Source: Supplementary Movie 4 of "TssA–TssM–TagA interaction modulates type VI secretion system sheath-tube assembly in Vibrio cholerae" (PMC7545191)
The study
The T6SS is a needle-like machine with a cytoplasmic sheath around an inner tube, anchored by a membrane complex and a baseplate. The authors delete or overexpress individual components and film the fluorescent sheath in live bacteria.

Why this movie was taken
It tests the T6SS protein TagA and its conserved N-terminal ImpA_N domain. Three panels, left to right: ΔtagA (whole gene deleted), ΔImpA (apparently the strain lacking only the ImpA_N domain of TagA; the label does not name the protein), and Parental. The strains carry VipA-sfGFP, a fluorescent sheath protein, in its normal contractile form. GFP is shown in grayscale; bright signal is concentrated sheath protein. Cells lie on agarose pads, imaged by widefield microscopy every 10 s for 5 min (31 frames). No clock is printed; the white bar's length is not stated.

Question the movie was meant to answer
How do the number, shape, length, position and behaviour over time of the sheath structures compare among the three strains?

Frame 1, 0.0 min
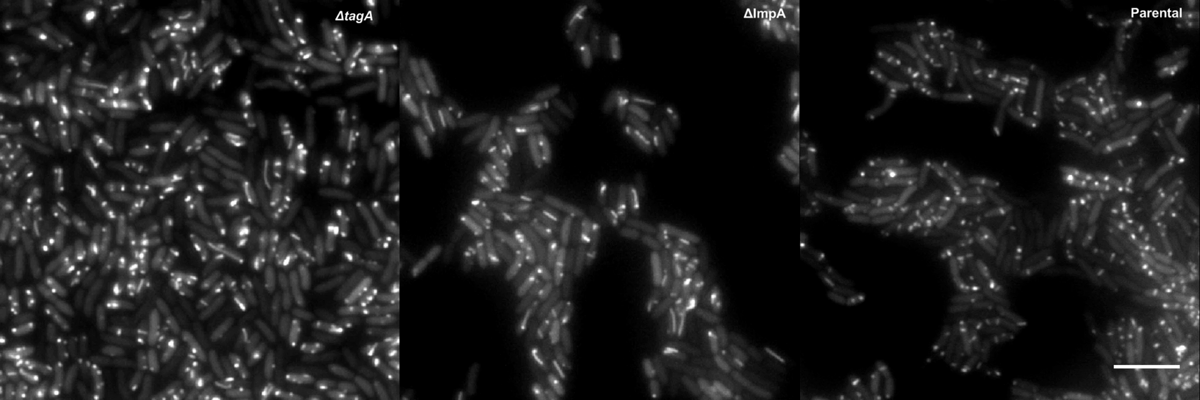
In each of these *V. cholerae* populations the T6SS is already active, with VipA-sfGFP partitioned between a faint cytoplasmic pool of free subunits and bright assembled sheath. Known work gives the normal cycle: a membrane complex and baseplate anchor the machine at the envelope, VipA/VipB sheath polymerises around the Hcp tube across the cell within tens of seconds, contracts in milliseconds to about half its length, driving the tube outward, and is then recycled by ClpV. TagA is already known to stop growth at the opposite membrane, in enteroaggregative *E. coli* and also in *V. cholerae*, where its loss gives longer, bent sheaths [PMC6745524]. The open point here is whether losing only ImpA_N does the same.

All three strains contain sheath structures, so neither TagA nor the domain is required for assembly. ΔImpA cells carry compact foci and straight rods, and in a few a sheath runs along much of the cell's long axis. ΔtagA cells also hold bright foci and several long, curved streaks; parental cells show mostly small foci and short rods. Scaled to cell area, parental cells carry somewhat more bright structures, about 1.2 times ΔtagA and 1.5 times ΔImpA. Rods are probably extended sheaths and the brightest compact bodies contracted ones, but foci could also be early assemblies or sheaths seen end-on, which one frame cannot settle.

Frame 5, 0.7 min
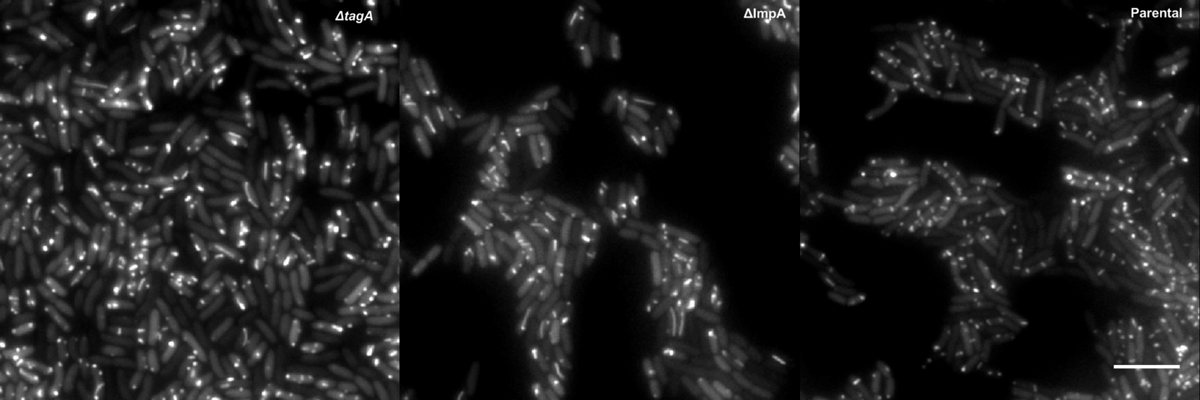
The ΔtagA machines are still firing. In one cell a long, curved sheath holds its length for the first 20 s, then within a single 10 s interval becomes a straight, brighter rod a little over half as long, which persists to 0.7 min. That abrupt halving fits contraction, since disassembly should dim the sheath. The millisecond stroke itself falls between frames, and the remaining rod has probably not yet been recycled by ClpV. Another long ΔtagA sheath shortens and brightens by 0.3 min. So TagA is not needed for firing.

A neighbouring ΔtagA sheath, already bowed and far longer than the cell is wide, lengthens by about a quarter over these 40 s: one end stays put while the other advances along the cell's long axis. Polymerisation that carries on in so long a sheath is what loss of TagA's stop predicts, although a naturally curved vibrio could contribute to the bow.

In ΔImpA, a long rod at a cluster edge is shorter and brighter by 0.3 min, and one in the central cluster lengthens until 0.3 min, then is a short, bright rod by 0.5 min; both are probably contractions. Parental foci and short rods rearrange too, but no complete cycle is evident yet.

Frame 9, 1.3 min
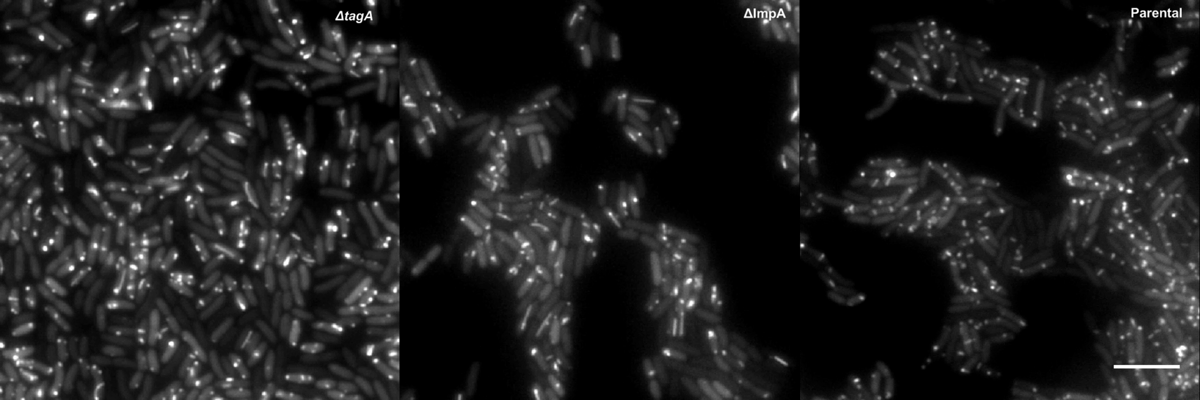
The ΔImpA machines now show a clear firing event. Of two long, parallel sheaths in the right-hand cluster, one holds its full length to 0.8 min, bowing slightly, then by 1.0 min is a straighter, brighter rod about 60% as long. One end stays put while the other retracts, as expected if the baseplate anchors the fixed end and the sheath contracts toward it. The short rod is still there at 1.3 min, so ClpV has probably not yet dismantled it. The adjacent sheath stays long throughout, as does another in a neighbouring group, so ImpA_N is not required for firing, nor for staying extended for about 40 s. Elsewhere, two ΔImpA sheaths lengthen gradually over tens of seconds, fitting subunit-by-subunit polymerisation.

ΔtagA also fires: a sheath several cell widths long becomes a brighter rod about 60% as long by 0.8 min.

Parental machines build differently. In two cells a new sheath crosses from one side to the other by 1.2 min, and a third is crossing by 1.3 min. All lie across the short axis and none runs along the cell, as expected if TagA stops growth at the opposite envelope.

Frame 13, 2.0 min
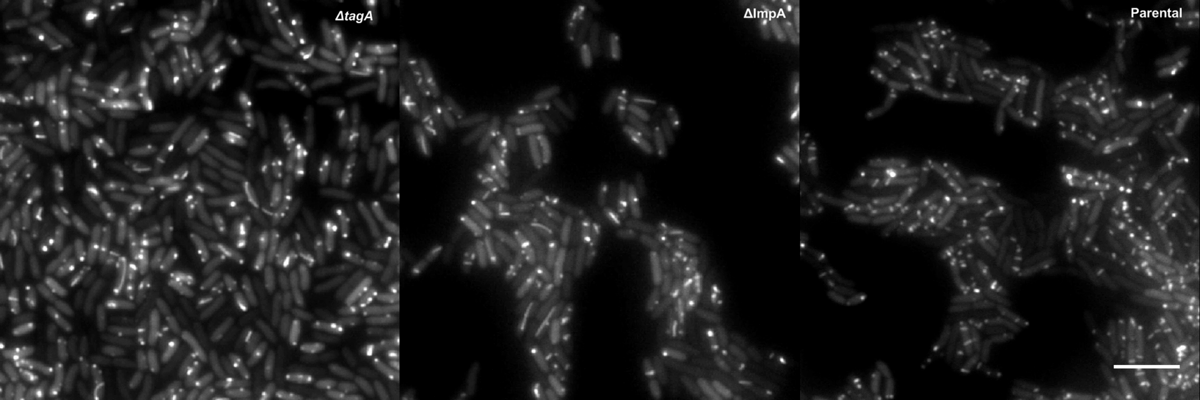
The ΔImpA machines run through growth, firing and dismantling side by side. A curved sheath in the central cluster lengthens by about a quarter and bows over these 40 s, consistent with continued polymerisation, perhaps after its tip meets the envelope. Nearby, a thin oblique sheath becomes a shorter, brighter rod between 1.5 and 1.7 min, and another, in the small group between the clusters, does so by 1.8 min, as expected for contraction. The long neighbour of the sheath that fired earlier loses its far part by 1.7 min, but without brightening, so breakage or detachment is as likely as firing.

Dismantling is slower. The rod left by that earlier firing is still present at 2.0 min, and another short rod dwindles to a fading focus, fitting ClpV recycling. Two other long sheaths are still slowly lengthening. One in the upper-right group holds its length, extended since the start.

In ΔtagA, a sheath fires by 1.5 min while another nearly doubles in length along its cell. Parental sheaths do neither: those that have crossed their cells keep the same length and crosswise position to 2.0 min, so they are held there, presumably capped by TagA.

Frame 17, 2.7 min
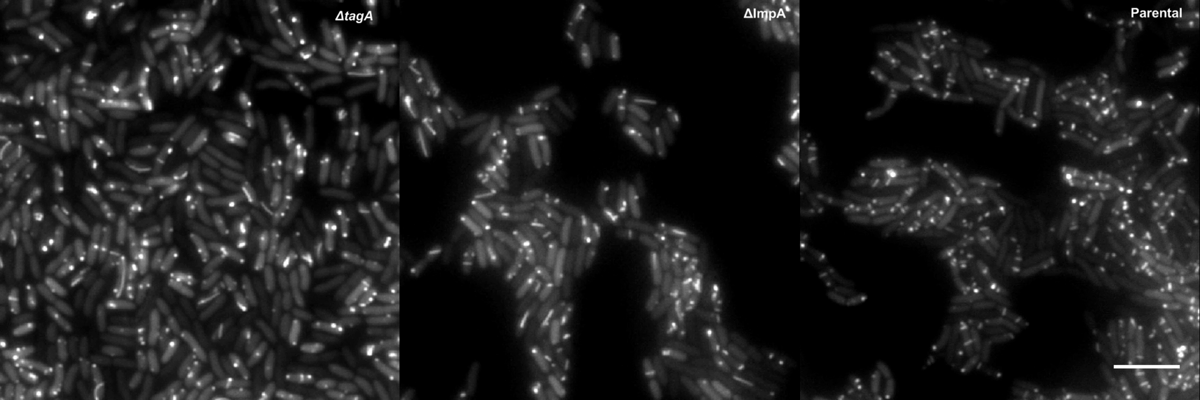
The ΔImpA machines fire repeatedly over these 40 s, so long sheaths built without ImpA_N remain competent to contract. The bowed sheath in the central cluster becomes a straight, brighter rod half as long by 2.2 min. Its bend disappears with the extra length, as expected if a long, flexible sheath was buckling inside the cell, though cell curvature remains possible. Lower in that cluster, two long neighbours contract one step apart, by 2.2 and 2.3 min, toward opposite ends, so adjacent machines do not fire in unison. In the right-hand group, a sheath more than doubles in length between 1.8 and 2.3 min and then shortens abruptly by 2.5 min, separating slow polymerisation from rapid contraction. The rods persist to 2.7 min, so recycling lags well behind firing.

ΔtagA shows what continued growth does. A sheath that lies across its cell at 2.2 min doubles in length by 2.7 min and swings toward the long axis, as if its tip, not stopped at the far envelope, were being pushed along it. The long bowed sheath seen since the start, steady in length from 0.7 min, finally contracts by 2.2 min.

The parental sheaths that crossed their cells earlier are still held crosswise, and a new one spans its cell by 2.5 min without turning.

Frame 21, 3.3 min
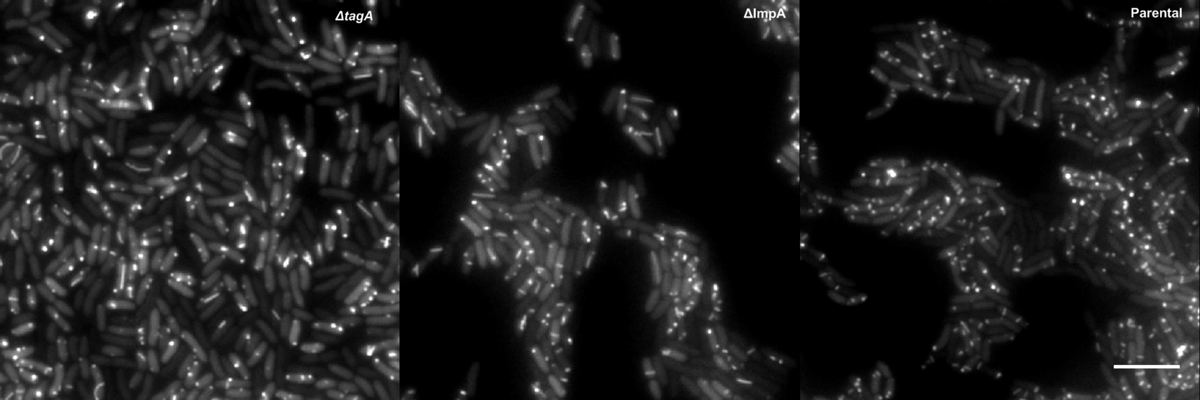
The ΔImpA machines again pass through assembly and firing out of step with one another. In the upper-left group, a long sheath lengthens slightly from 2.7 to 3.2 min, then by 3.3 min is a brighter rod a little under 60% as long, its far end retracted toward the end that stayed put, presumably the baseplate. A thinner sheath lower in the central cluster extends by 3.0 min and shortens abruptly in the same final step, so some machines fire soon after assembly. By contrast, a sheath at the cluster's edge turns onto its cell's long axis and bows around 3.0 min without firing, so bowing need not signal imminent contraction.

Three ΔtagA sheaths contract by 2.8 and 3.0 min, including the one that swung round earlier and another more than three cell widths long that bowed just before it halved. In a further ΔtagA cell, a sheath lying crosswise at 2.7 min rotates and nearly doubles in length by 3.3 min, now running along the cell.

Parental machines also complete their cycle. A sheath that had spanned its cell since about 1.5 min shortens by a third and brightens by 3.0 min, and a second does so by 3.2 min. These strokes start from about a cell's width, so they are far shorter than the mutants'.

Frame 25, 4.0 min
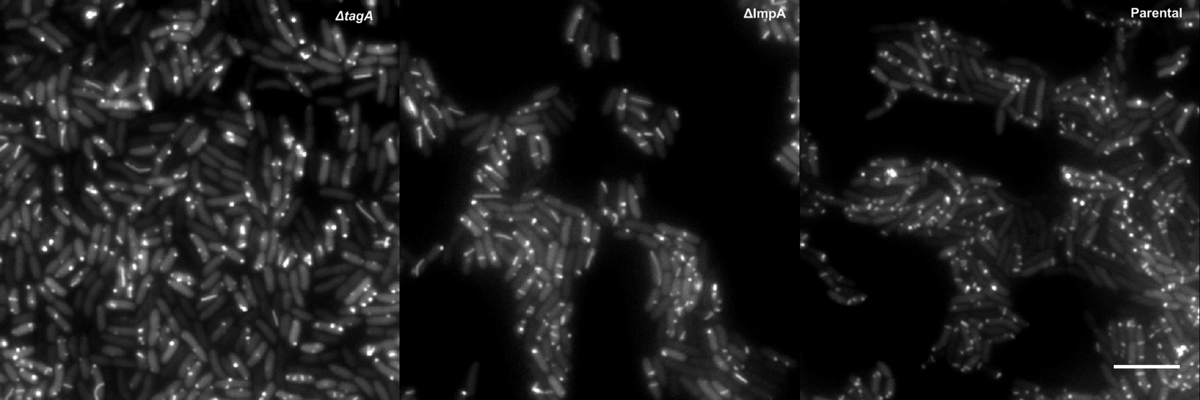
The ΔImpA machines keep assembling while others fire. In the small upper-right group, a sheath lengthens slightly until 3.5 min, then by 3.7 min is a brighter rod a little over half as long. Its upper end stays put, so the baseplate probably lies there. In the same step, a thin oblique sheath in the adjacent cell becomes a short, bright rod. Their coincidence could reflect one cell responding to another's hit, known in *Pseudomonas aeruginosa*, but a single pair may be chance.

The sheath at the cluster's edge, already along its cell's long axis, lengthens by another third, so growth continues well past a cell's width. In an isolated cell, a sheath near one pole bends out of its crosswise position and extends along the cell, while the contracted rod at the other pole collapses to a bright focus by 3.8 min, probably through ClpV recycling.

Two strongly bowed ΔtagA sheaths that had been following their cells' length straighten into brighter rods by 3.8 and 4.0 min, one of them a little over half as long. Parental cells keep their sheaths short: one at a cluster edge stays locked across its cell, and another in a neighbouring cell becomes compact by 3.7 min.

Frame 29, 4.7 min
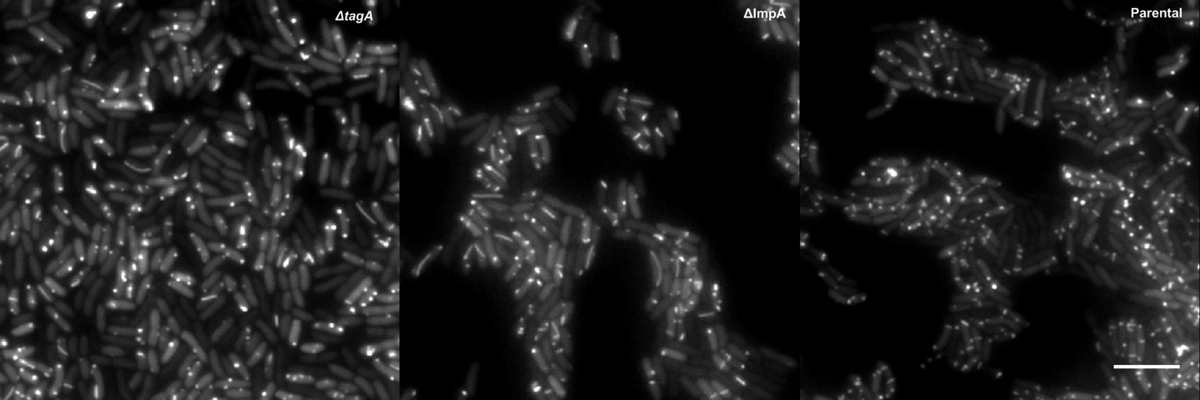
In ΔImpA, growth past the cell's width is plainest in the isolated cell. The sheath that began across one pole now curves out along the cell and lengthens by about a third, past midcell. Meanwhile the polar focus left by an earlier contracted sheath fades to less than half, yet the cell's total VipA-sfGFP stays constant to within a few per cent. Subunits are therefore redistributed rather than lost, probably from the old structure through the cytoplasmic pool, although their route is not seen.

A sheath that lay across another cell at 4.0 min tilts and lengthens until about 4.5 min, then is a short, bright rod by 4.7 min, so it probably fired; a separate structure appears nearer the pole. In the left-hand group a long sheath shortens and brightens by 4.2 min, and one in the central cluster by 4.7 min. The cluster-edge sheath keeps lengthening slightly.

A bowed ΔtagA sheath reaches its final length by 4.2 min, about three cell widths, and then holds it, so a sheath can wait without TagA. A parental sheath held crosswise since 2.5 min contracts by 4.5 min. One parental sheath is longer, over two cell widths by 4.7 min, so long sheaths are rare but not absent there.

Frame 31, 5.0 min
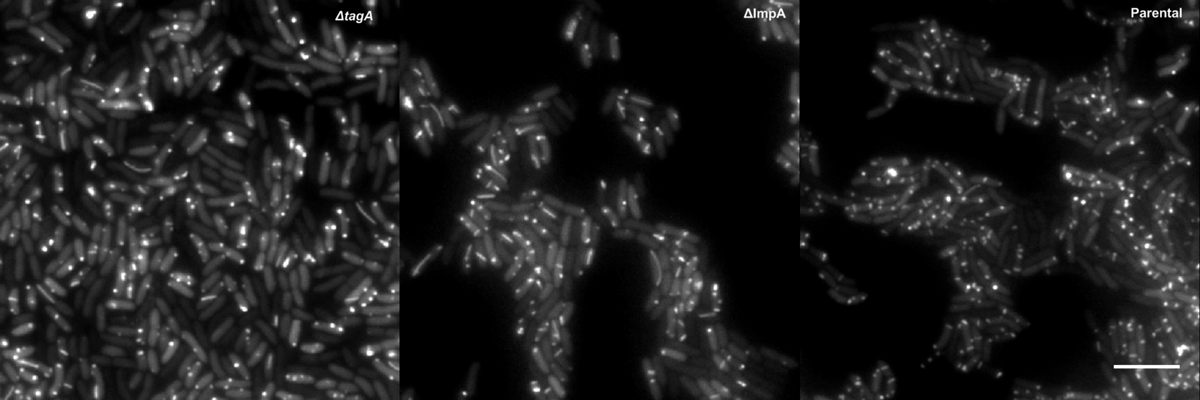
The ΔImpA machines end the movie still firing. The long sheath at the edge of the central cluster, which has grown along its cell for minutes, becomes a brighter rod a little over half as long by 4.8 min, and a bowed sheath in the right-hand cluster shortens in the same step. One 10 s step later, a sheath at the right edge of the central cluster and two more on its left side shorten and brighten too, probably by contraction. These cells are not neighbours, so independent firing is the simplest reading. The rods formed by 4.8 min persist at 5.0 min, before any visible recycling. The bowed sheath lining the right-hand cluster stays extended.

In ΔtagA, a sheath that grew along its cell contracts by 4.8 min to a straight rod about 70% as long, while the bowed one holds its length. Parental cells show mainly foci and short, crosswise rods, with one long exception.

Overall, assembly and firing need neither TagA nor ImpA_N, but stopping does: parental sheaths usually halt once they span the cell, whereas sheaths in both mutants turn, lengthen along the cell and often bow before firing. That fits a TagA stop that requires ImpA_N. Firing rates remain uncompared.

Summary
The T6SS works as a spring-loaded needle. VipA/VipB sheath polymerises from an envelope-anchored baseplate, contracts to expel the inner tube, and is dismantled by ClpV. All three strains assemble and fire throughout the movie, but they differ in where growth stops.

Parental sheaths grow across the cell's short axis, stop when they span it (by 1.2, 1.5, 2.5 min), stay there for roughly 1.5 to 2 min, then become shorter, brighter rods within one 10 s step (by 3.0, 3.2, 4.5 min). ΔtagA sheaths start crosswise in some cells (2.2, 2.7 min), swing onto the long axis as they lengthen, reach about three cell widths, often bow, and contract to about half to 70% (by 0.5, 0.8, 1.5, 2.2, 3.0, 4.0, 4.8 min). ΔImpA sheaths do the same: one at a cluster edge turns onto the long axis and keeps lengthening from 1.8 min until it contracts by 4.8 min. Others fire by 1.0, 1.7, 2.2, 3.3 and 3.7 min. Contracted rods persist for tens of seconds to about two minutes, then shrink, probably through ClpV recycling.

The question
The movie answers most of it. Counted per cell area, parental cells hold about 1.5 times more changing structures than either mutant, whereas rods clearly longer than a cell's width are about four to six times commoner in ΔtagA and seven to twelve times commoner in ΔImpA than in parental cells. Parental sheaths are short and crosswise, with a rare long exception (4.7 min); mutant sheaths are long, often bowed and aligned with the cell. Contraction and recycling occur in all three. This matches earlier work on *V. cholerae* ΔtagA [PMC6745524] and fits a TagA stop that requires ImpA_N, though unstable truncated protein would look similar. Firing rates per cell remain uncompared, and one field per strain, with ΔtagA slowly losing sharpness, makes the ratios approximate.

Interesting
1. Mutant sheaths turn from crosswise to lengthwise as they grow (ΔtagA 2.2–2.7 and 2.7–3.3 min; ΔImpA isolated cell 3.0–5.0 min). The tip probably meets the far envelope and is pushed along it, and bowing follows (fairly confident). Imaging membrane, TssA at the tip and sheath together would test this; straight cells lacking CrvA would remove the contribution of cell curvature.

2. Some mutant sheaths wait. One ΔtagA sheath keeps its length for about 80 s (0.7–2.0 min), and one ΔImpA sheath never fires in 5 min. Earlier work reported that ΔtagA sheaths do not stay extended before contraction [PMC6745524]. Reaching a pole or exhausting the pool may also stop growth (a guess). Faster filming with many holding times per strain would decide.

3. In one ΔImpA cell, a sheath lengthens as a spent sheath at the other pole fades, while total VipA-sfGFP stays constant (4.0–4.7 min). Recycled subunits probably feed new assembly (moderate confidence). Photoconverting VipA in the old structure, with and without ClpV, would test it.

